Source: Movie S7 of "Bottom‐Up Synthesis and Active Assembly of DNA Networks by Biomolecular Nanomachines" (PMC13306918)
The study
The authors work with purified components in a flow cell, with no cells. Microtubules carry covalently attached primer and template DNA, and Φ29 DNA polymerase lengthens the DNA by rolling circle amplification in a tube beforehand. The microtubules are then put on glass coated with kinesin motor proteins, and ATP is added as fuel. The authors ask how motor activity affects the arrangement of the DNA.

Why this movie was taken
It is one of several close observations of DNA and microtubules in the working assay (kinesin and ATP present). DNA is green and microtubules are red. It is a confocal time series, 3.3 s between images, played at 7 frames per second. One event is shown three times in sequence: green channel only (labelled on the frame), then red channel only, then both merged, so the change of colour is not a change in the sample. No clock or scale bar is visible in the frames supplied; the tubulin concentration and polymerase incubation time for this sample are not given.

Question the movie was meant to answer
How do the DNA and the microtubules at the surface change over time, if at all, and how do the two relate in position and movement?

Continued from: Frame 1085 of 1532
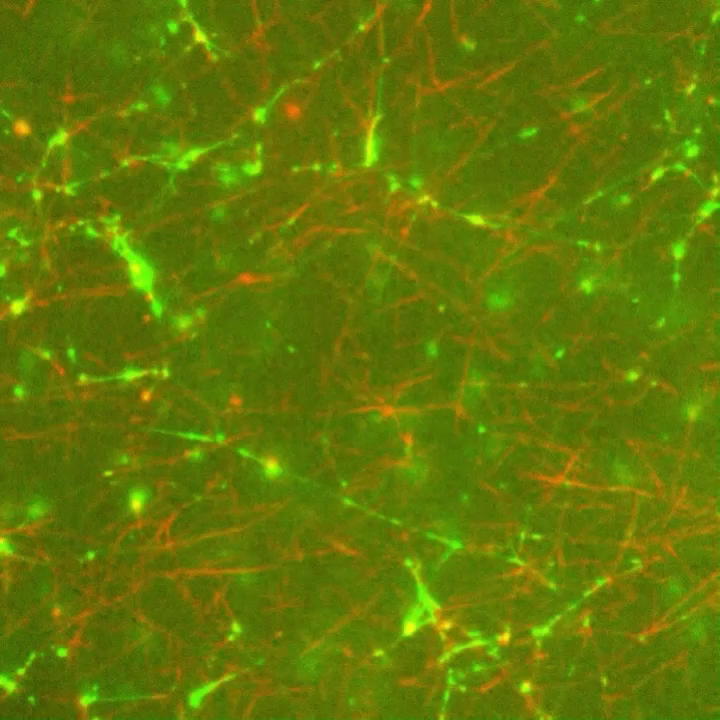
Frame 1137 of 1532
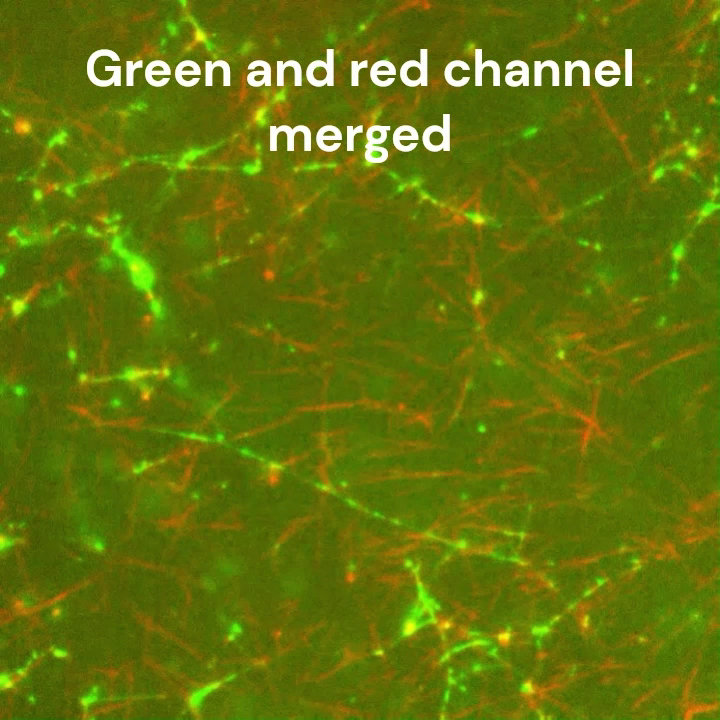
A microtubule bundle hauls DNA across the surface, the clearest sign so far that motors can move this cargo. Filaments first gather into a long, bowed track beneath a DNA knot in the upper network. A DNA blob appears beside the knot, joins the track's upper end and then moves down along it, while the knot stays behind. The bundle extends ahead of the blob, so kinesin is probably driving it downward with the DNA at its rear. A drifting blob would be unlikely to follow the track so closely. The blob slows as it nears the meeting point of splaying filaments, perhaps because the bundle is snagging or dispersing there. It could have been torn from the network or have landed from solution. My earlier "emptying" track was therefore probably, at least in part, this bundle's rear end moving away.

On the long diagonal, the thick bead shrinks and the DNA line becomes more continuous, yet it stays in place as nearby microtubules turn over. That again suggests stretched, anchored DNA.

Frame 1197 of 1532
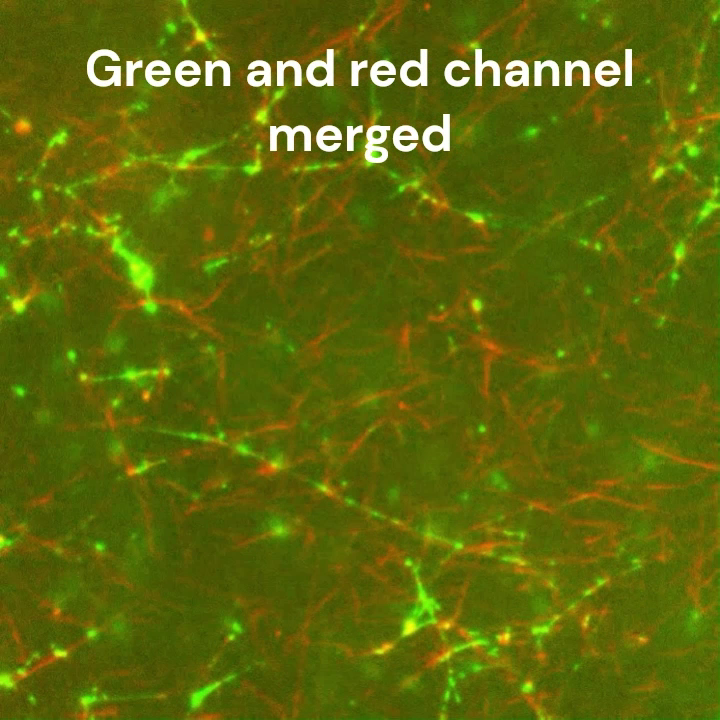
The motor-hauled DNA blob has parked, and the microtubules have moved on without it. The blob creeps slightly farther early in the interval, then stops. The track above it is still strong at first, then disperses, while different filaments continue to splay or bend just beyond the blob. The DNA has probably come off its carrier or caught on the surface and may now help snag traffic, although filaments already met there before it stalled, so DNA need not have created that site. A smaller DNA speck appears nearby and stays, so it was probably captured too.

A bead on the long diagonal strand likewise gathers a changing fan of microtubules without visible displacement of the strand, supporting anchored DNA as a contact point. The DNA-poor star of filaments dissolves, as expected for a transient crossing.

At the lower-left edge, a microtubule now lies along a DNA strand that also reaches farther outward. The filament may have drawn DNA out, or DNA-bearing material may have joined from solution.

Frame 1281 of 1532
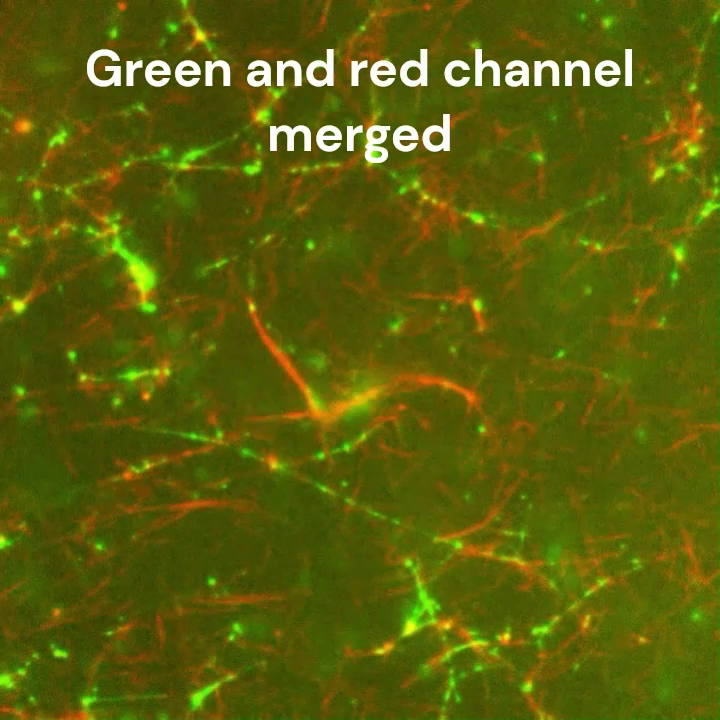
A second DNA blob is hauled across the surface and leaves a drawn-out strand behind. At the lower-left edge it starts at the end of the microtubule lying along an older deposit, then moves steadily away at about 1.3 µm per image (roughly 0.4 µm/s, like the first hauled blob) and parks after about 13 µm. A beaded DNA line spans the space between deposit and blob, then breaks up, leaving separate spots. The deposit probably held one end while kinesin pulled the other until the DNA parted or let go, although no single carrier stays clearly visible at the blob throughout.

Beside the long diagonal, a blurred DNA blob settles onto a filament that ends near a stationary tubulin spot, then spreads along it within a few images into a beaded line. Its far end creeps toward the diagonal and then holds as tubulin there fades. So the "beaded branch" is landed DNA drawn out along a microtubule, with settling along the filament still possible.

The large bundle then lands, first as a DNA-tipped point trailing haze. Its arms are mostly tubulin, whereas DNA is concentrated at the upper-left tip and in the still blurred middle. DNA therefore travels with the bundle and could link filaments there, but colocalisation does not prove crosslinking. The first parked blob and the largest clump hold their places.

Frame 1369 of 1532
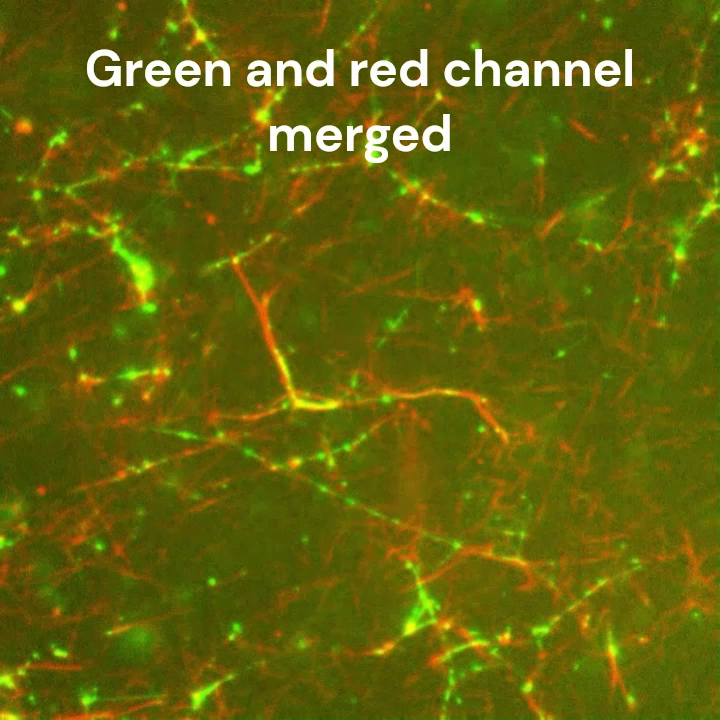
Opposing motor forces stretch the landed bundle, and DNA marks where it holds together. As its middle settles, DNA sharpens into a strong deposit around the inner corner, covering the stub and the lower part of the upper-left arm, while the rest of the arms stays mostly tubulin. This corner barely moves as the DNA-tipped arm creeps outward quickly, then stops at a short DNA streak already there, perhaps snagged by DNA–DNA contact.

Beyond the stub, microtubules bow away and buckle into a sharp kink, which then disperses. A thin DNA line carrying a bead stays almost straight beneath them, bridging the gap to the outer arm. The continuous track I attributed to filaments sliding back into overlap is therefore at least partly a DNA tether, probably pulled taut, although weak tubulin may lie along it.

Toward the lower right, a short haze sharpens within one image into a filament bundle with a DNA dot near each end, so it landed from solution. It then glides along its own axis at about 0.2–0.4 µm/s, carrying both dots while the surrounding mesh is largely still. The haze of the second large bundle shows little DNA so far, though defocus could hide some.

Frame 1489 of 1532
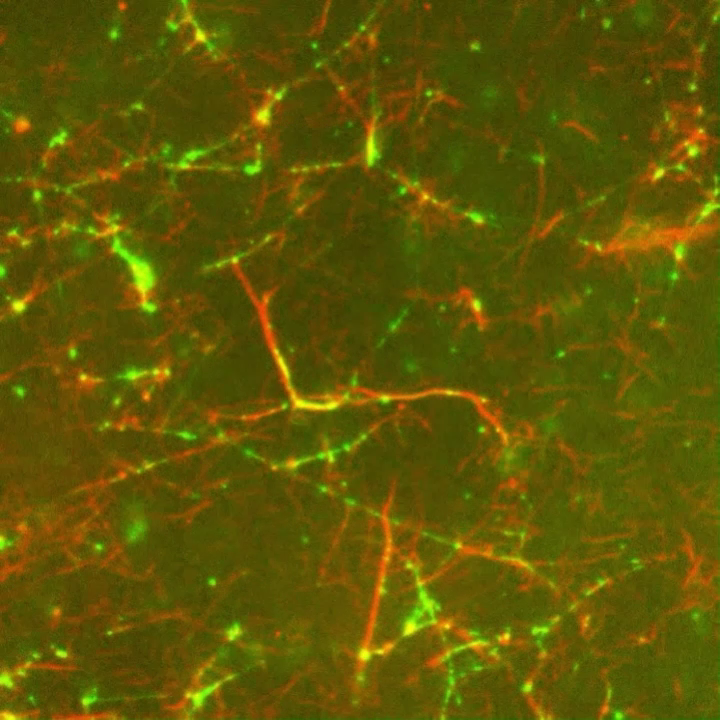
The second bundle brings its own DNA to the surface and carries it along as kinesin pushes. Its haze lingers, then the upper end touches down and contact spreads quickly downward. DNA appears with it: beads along the upper part of the rod, and a blurred blob near the lower end that sharpens as the rod comes into focus. The blob then slides about 3.5 µm down the rod's axis in some 20–30 s and parks where the rod crosses the tip of the branched clump's side arm, a DNA–tubulin site that was already there. The beads shift the same way, and the upper tip retreats along with them. The lasting bend forms where the rod crosses the long diagonal DNA strand, so that strand and the side arm are candidate snags, although crossing does not prove attachment.

In the first bundle, tubulin refills the gap beside the DNA tether. The short lower-right bundle splays as its leading end reaches the edge of the field; its rear DNA dot follows, slows and remains near the edge with a short DNA thread.

The third bundle arrives as a tubulin haze, with faint blurred DNA inside it, between DNA deposits already there. Most other DNA stays anchored, and the thin-filament mesh is almost at rest.

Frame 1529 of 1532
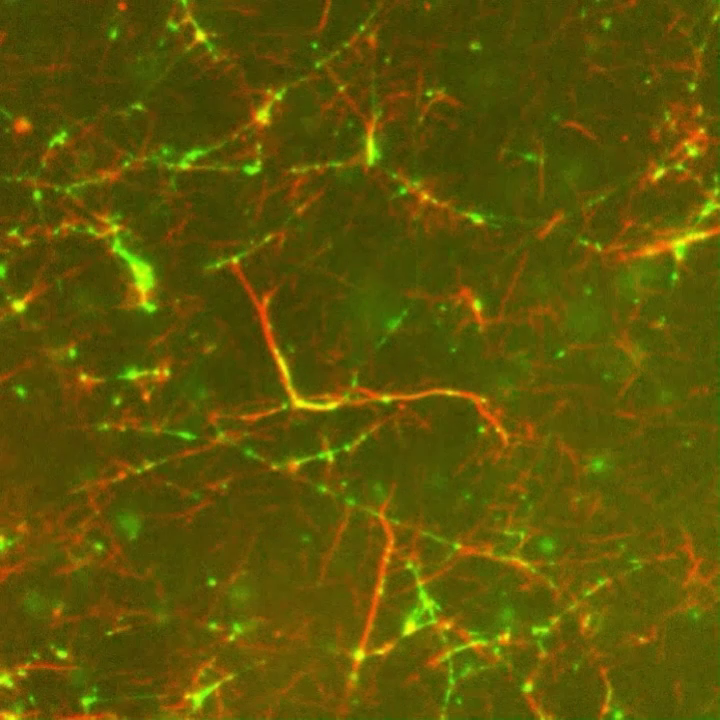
The third bundle brings DNA down with it and is then driven lengthwise. Its haze sharpens quickly into a tapered rod, and the faint blurred DNA inside it becomes a strong stretch along the rod. As the inner tip draws back about 1.7 µm toward the edge, this DNA moves the same way, shortens and gathers at a DNA deposit that does not move. Kinesin is probably pulling the bundle while that deposit anchors or catches its DNA, though the two may only overlap.

In the second bundle, the upper part folds over more sharply where it crosses the diagonal DNA strand, while the DNA blob at its lower end stays parked. That supports the strand as a snag, with motors still pushing against it.

The first bundle and the DNA scaffold hold still, and so does nearly all of the thin-filament mesh. With bundles still being driven, this stillness probably reflects jamming, snags or locally inactive motors more than spent fuel. Blurred DNA drifting past is probably still in solution.

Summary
Surface-bound kinesin uses ATP to propel microtubules, some of which carry long, flexible DNA. DNA reaches the surface alone or in microtubule bundles, and moving filaments then drag it, draw it into lines and park it. Frame numbers are used because one event, about 105 images (near 6 min at 3.3 s each), is shown three times. The opening card gives a 75 µm wide field.

The DNA network was present when first seen (185) and kept its layout to 629 while gaining lines and deposits. In the tubulin channel the mesh at first turned over almost everywhere (633–737), then slowed and was almost at rest by 1029–1081. The merged view linked the two. Two DNA blobs were hauled about 8 and 13 µm at roughly 0.4 µm/s and parked (1102–1165, 1195–1252), the second leaving a beaded line that broke up. A DNA-bearing bundle landed by 1281, then stretched and buckled by 1369 with a DNA line bridging its gap. A second bundle brought its own DNA, moved it about 3.5 µm and bent where it crossed an older strand (1432–1489). A third brought DNA down and was driven lengthwise by 1529.

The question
The movie answers the question largely, by description. DNA is added to the surface: the area it covers rose by roughly 30% from 1084 to 1529, an estimate because the background also fell. Older DNA mostly stays in place. The microtubules change more: outside DNA sites and large bundles, nearly half of the filament signal was replaced within 10 s at first, but only about 3% by the end. The two overlap in part: many filaments lack detectable DNA and many DNA strands lack a visible filament (1085, 1137). They move together most clearly in the hauled blobs and landed bundles. Tubulin over the original DNA sites rose by about half (1084–1529).

The movie does not prove that motors cause each change. It has no ATP-free comparison, and bundles also settle from solution. In the paper's Movie S1, where no DNA is visible, turnover stays constant throughout, but that sample is not a matched control.

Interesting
1. Gliding may jam around DNA. The mesh slows as tubulin gathers at fixed DNA sites, yet newly landed bundles still move (1348–1378, 1438–1465, 1492–1513), which argues against general ATP exhaustion. The slowing is clear, its cause only moderately so: crowding, light damage to motors or sticky glass could contribute. Compare matched DNA-free microtubules, add DNase after arrest, and add fresh ATP.

2. DNA may be an elastic tether within bundles. A nearly straight DNA line spans the gap while microtubules buckle (1369), and tubulin later refills it (1489). Confidence is moderate, because faint microtubules could bear the load. Cut the line by laser or add DNase and look for recoil, using brighter tubulin labelling.

3. DNA can part from its apparent carrier. Both hauled blobs stay where they stop while the microtubules around them change, despite covalent primer attachment. Strands may break, unattached product may be carried, or short tubulin fragments may remain. Separation is fairly likely, its mechanism unknown. Label primer, product and tubulin separately, and compare washed with unwashed samples.

